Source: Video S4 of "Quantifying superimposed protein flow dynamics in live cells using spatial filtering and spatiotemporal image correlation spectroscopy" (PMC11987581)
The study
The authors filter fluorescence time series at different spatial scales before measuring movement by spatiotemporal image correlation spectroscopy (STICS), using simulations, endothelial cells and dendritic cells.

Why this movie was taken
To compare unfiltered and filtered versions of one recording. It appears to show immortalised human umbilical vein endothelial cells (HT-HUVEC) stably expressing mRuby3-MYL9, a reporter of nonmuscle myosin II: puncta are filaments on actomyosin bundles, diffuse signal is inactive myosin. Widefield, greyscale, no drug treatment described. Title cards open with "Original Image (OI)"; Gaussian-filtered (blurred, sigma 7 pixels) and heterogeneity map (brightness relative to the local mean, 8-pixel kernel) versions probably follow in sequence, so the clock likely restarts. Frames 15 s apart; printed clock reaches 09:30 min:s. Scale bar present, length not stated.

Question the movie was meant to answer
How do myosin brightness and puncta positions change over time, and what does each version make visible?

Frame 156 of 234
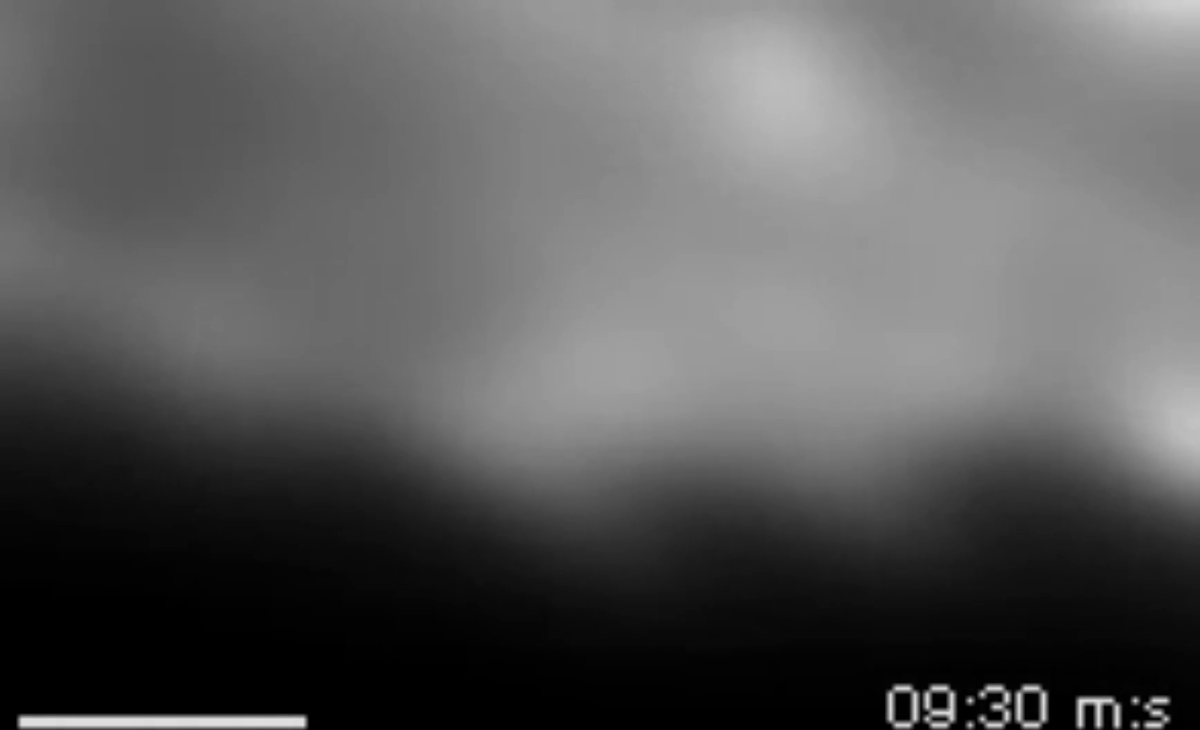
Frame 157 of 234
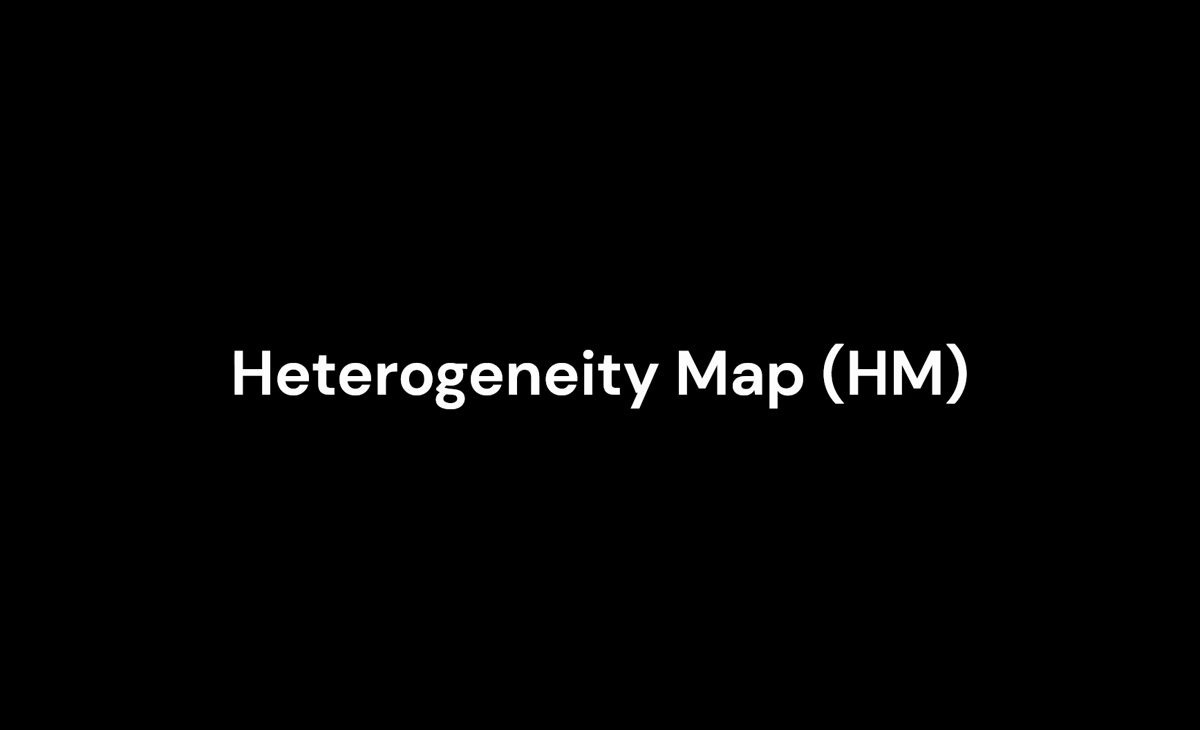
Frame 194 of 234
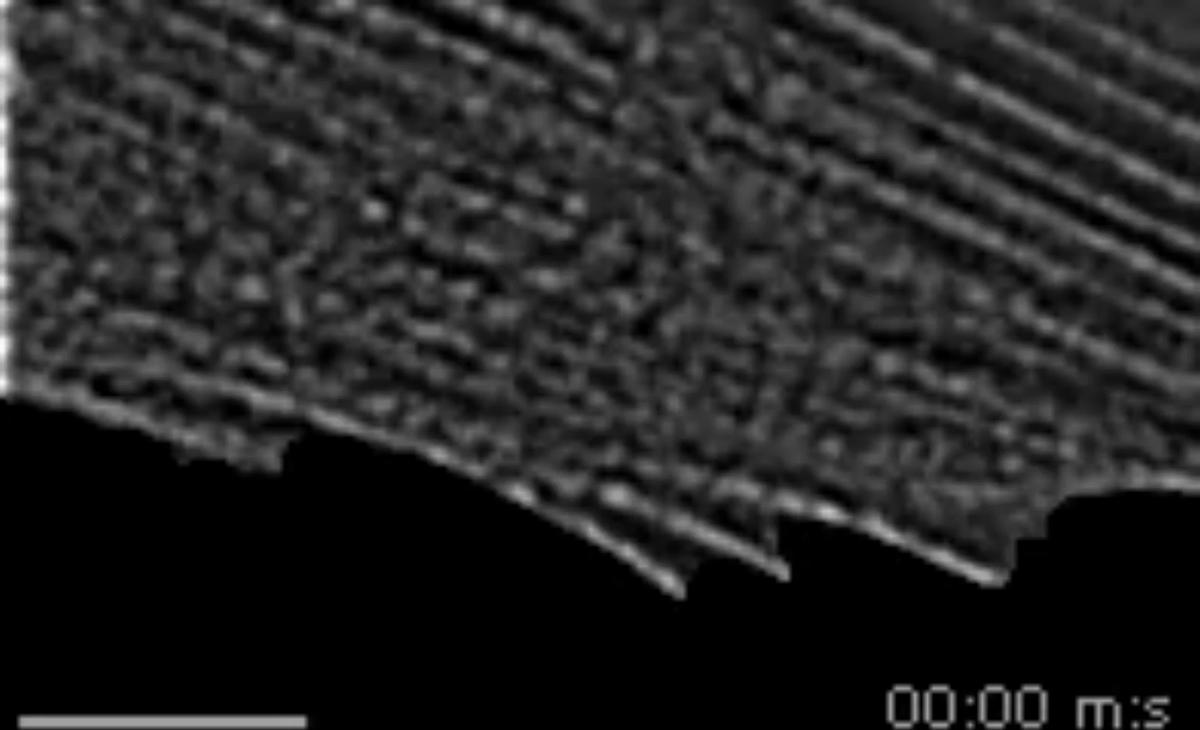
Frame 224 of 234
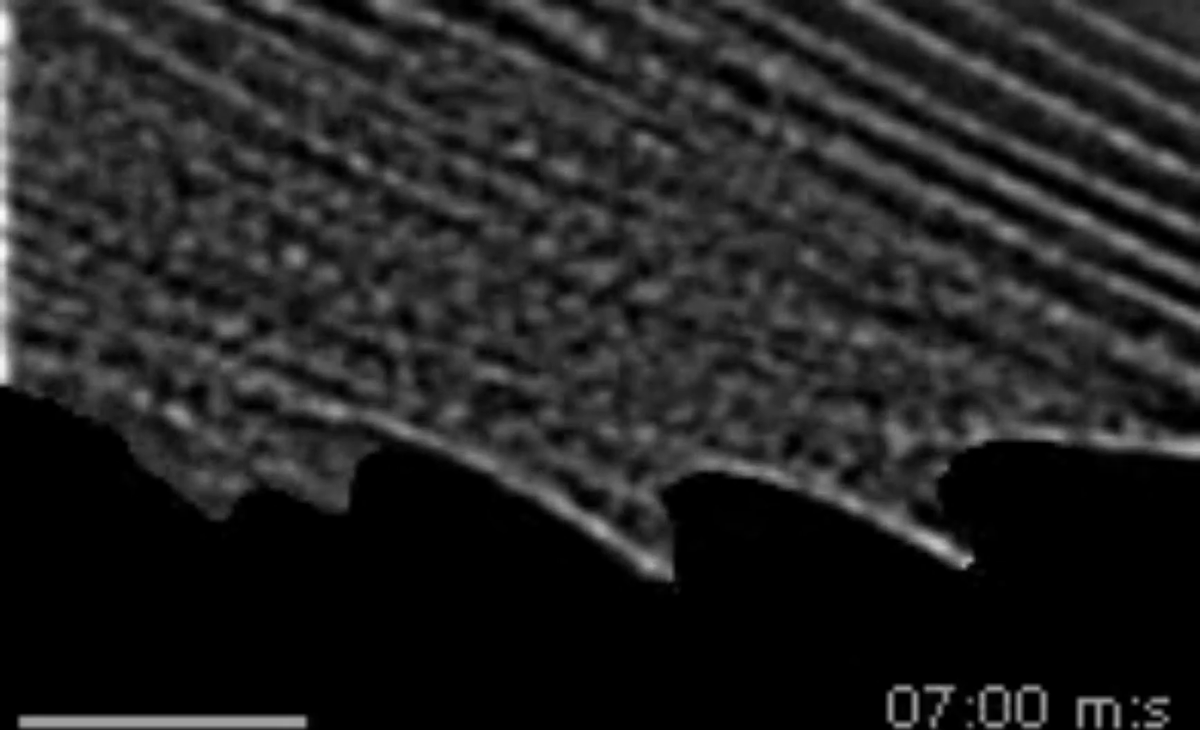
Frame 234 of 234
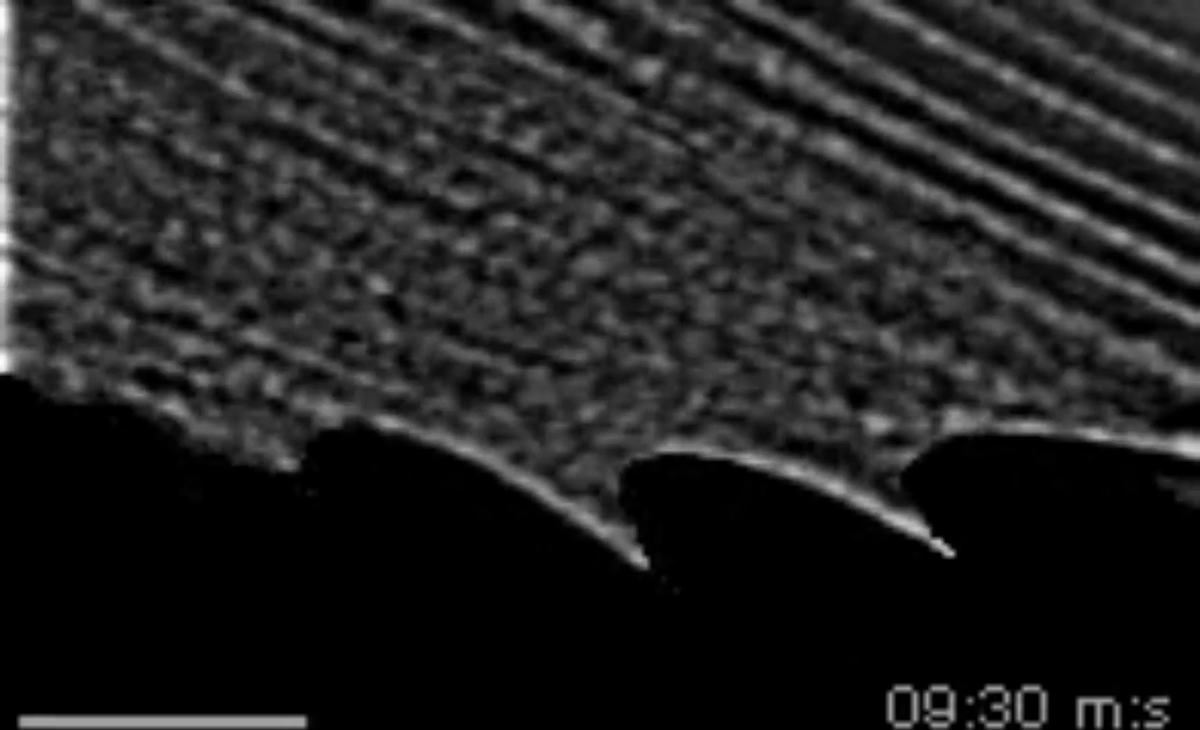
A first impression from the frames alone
The edge first withdraws with the myosin rise, then ruffles at the same site after the peak. Frames show the far border retreating while the pulse builds (mainly 01:00–03:30). A weakly textured protrusion then appears around 04:30, is largest near 06:15, and has mostly collapsed by 09:30. The order is contraction, then protrusion, then collapse within one patch of edge. Rho and Rac are known to be active in alternation at some cell edges. Inference: the pulse may leave a permissive, low-contractility state that allows protrusion, or local contraction may push cytoplasm forward. The sheet is largest as the crest leaves, so it is not the source of the earlier signal.

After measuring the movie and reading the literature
Cell edge dips, then ruffles, beside myosin wave
In one event in one blood-vessel cell, the edge drew in slightly and then pushed out a short-lived sheet as a wave of myosin brightness passed, but the sheet grew while local myosin was still near its peak, and across the cell's edge myosin pulses and advances coincided no more often than chance.

Missing tests first: no second cell, Rho or Rac sensor, tension marker or triggered pulse is available. What follows rests on one event in one cell, and cause is untested.

The shape change is seen. At the left of the free edge the border moves inward by 0.6-0.8 um (2.4 um where a small spike shortens), reaching its minimum at 3:30; slow drift of fibres by 0.6 um may contribute to this small step. A thin sheet appears at about 4:00, covers about 33 um2 at 6:15-6:30 and falls to 11 um2 by 9:30. The filtered images cut off dim areas, but thresholds on the originals put the extremes at similar times.

The order relative to myosin is weaker than claimed. The pulse is a wave running along the edge at about 4.4 um/min, so each place has its own peak, from 4:00 at the far left to 6:30 at x 320-420 px. When the edge moves outward fastest, MYL9 is at 88-100% of its local maximum in five of six windows. The sheet grows with the crest; only its full extension and collapse come later. A low-myosin permissive state is therefore not supported.

The clip is a crop of whole-cell movie s001, which shows many protrusions on both edges. Of 40 local MYL9 pulses, 10 had an advance starting near the peak, against about 13 expected by chance shifts, and delays vary widely. The mean MYL9 trace around protrusions resembles random times. Some measurements go the other way. Of 15 protrusion clusters, the index event and one small upper-edge cluster show a clear rise and fall, and the second fits the first reader's order well. Further along the wave's path the edge withdrew during the clip, but some windows advanced several minutes later as myosin fell. Outward motion is also followed by lower myosin about 6 min later, partly for geometric reasons. Longer delays had no null test. The reader's pairing thus lacks support in this cell, without being excluded.

The likeliest reading, about 60%, is a common endothelial protrusion-retraction cycle overlapping a myosin wave. The nearest paper opened, PMC11378911, describes such cycles, Rho pulses and myosin rising from retraction onset in the same cell line with the same reporter. The source passages read discuss the wave and puncta flow, not the edge; Fig 4C has an unremarked magenta patch at the sheet's place. What is left as new is a single event in which a sheet grew while local myosin was high.

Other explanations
(1) Pulse leaves a low-contractility permissive state, about 8%. Against: MYL9 at 88-100% of maximum at fastest advance in five of six windows; for: the sixth window (77%) and the upper-edge cluster. MYL9 brightness is not contractility, and NM2 lags Rho in this line (PMC11378911), so falling Rho under lagging myosin is not excluded.
(2) Contraction pushes cytoplasm forward in phase with the wave, about 12%. Timing fits the one event; several windows further along withdrew 3-5 um during the clip under rising or high MYL9. No pressure marker: untested.
(3) A shortening spike is lost and a lamellipodium refills the edge, independent of the pulse, about 15%. The spike disappears as the sheet starts; one case, untested.
(4) Mask, haze, focus or display artefact, under 5%. Haze rises (far zone 3.8 to 5.3) but texture and several thresholds agree.
(5) Drift: upper-right fibres shift steadily 17.6 px (0.6 um) over 9 min. This is comparable to the 0.6-0.8 um withdrawal, so part of the small withdrawal could be bulk or fibre movement; it cannot make the 2-3 um sheet cycle.

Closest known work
PMC11378911 (passages read) is nearest: same HT-HUVEC line and mRuby3-MLC reporter, protrusion-retraction cycles (protrusions about 4.2 min), pulsatile and propagating Rho activity and retraction, MLC low in protrusions and early retractions, rising from retraction onset (30 events). Left as new: one event whose sheet starts while MYL9 is near its local maximum.
PMC10724141 (passages read): Rac at protrusion, then Rho at retraction; not a myosin pulse before a ruffle.
PMC7380942 (passages read): propagating RhoA/Rac1 waves and edge cycles; no MYL9 edge timing in the passages.
PMC8942371 (passages read): Rac1/RhoA timing around edge movement; states actomyosin dynamics were not analysed.
PMC4320108 (passages read): HUVEC local lamellipodia, fewer with blebbistatin; no local myosin timing in the passages.
PMC7710677 (abstract opening only, a check, not opened): local contraction pulses.

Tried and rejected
Cross-correlation of edge velocity with MYL9 in an edge-following band: no positive peak on the lower edge for outward motion 0-6 min after myosin (r up to 0.12, null 0.23); the negative value at -6 min (r -0.33) exceeds the null but is partly confounded; the upper-edge printout was cut off, so its positive lags are unknown. Lab-frame bands were used instead. The kymograph impression that travelling protrusions separate high from low myosin did not differ from random times on the mean. Template matching on the boxed half of s001 failed, then worked on the first half. The last clip window gave a script error; reported windows were complete. My earlier statements that only 1 of 15 clusters fitted, and that no sheet followed the wave further along, were too strong and are corrected here.

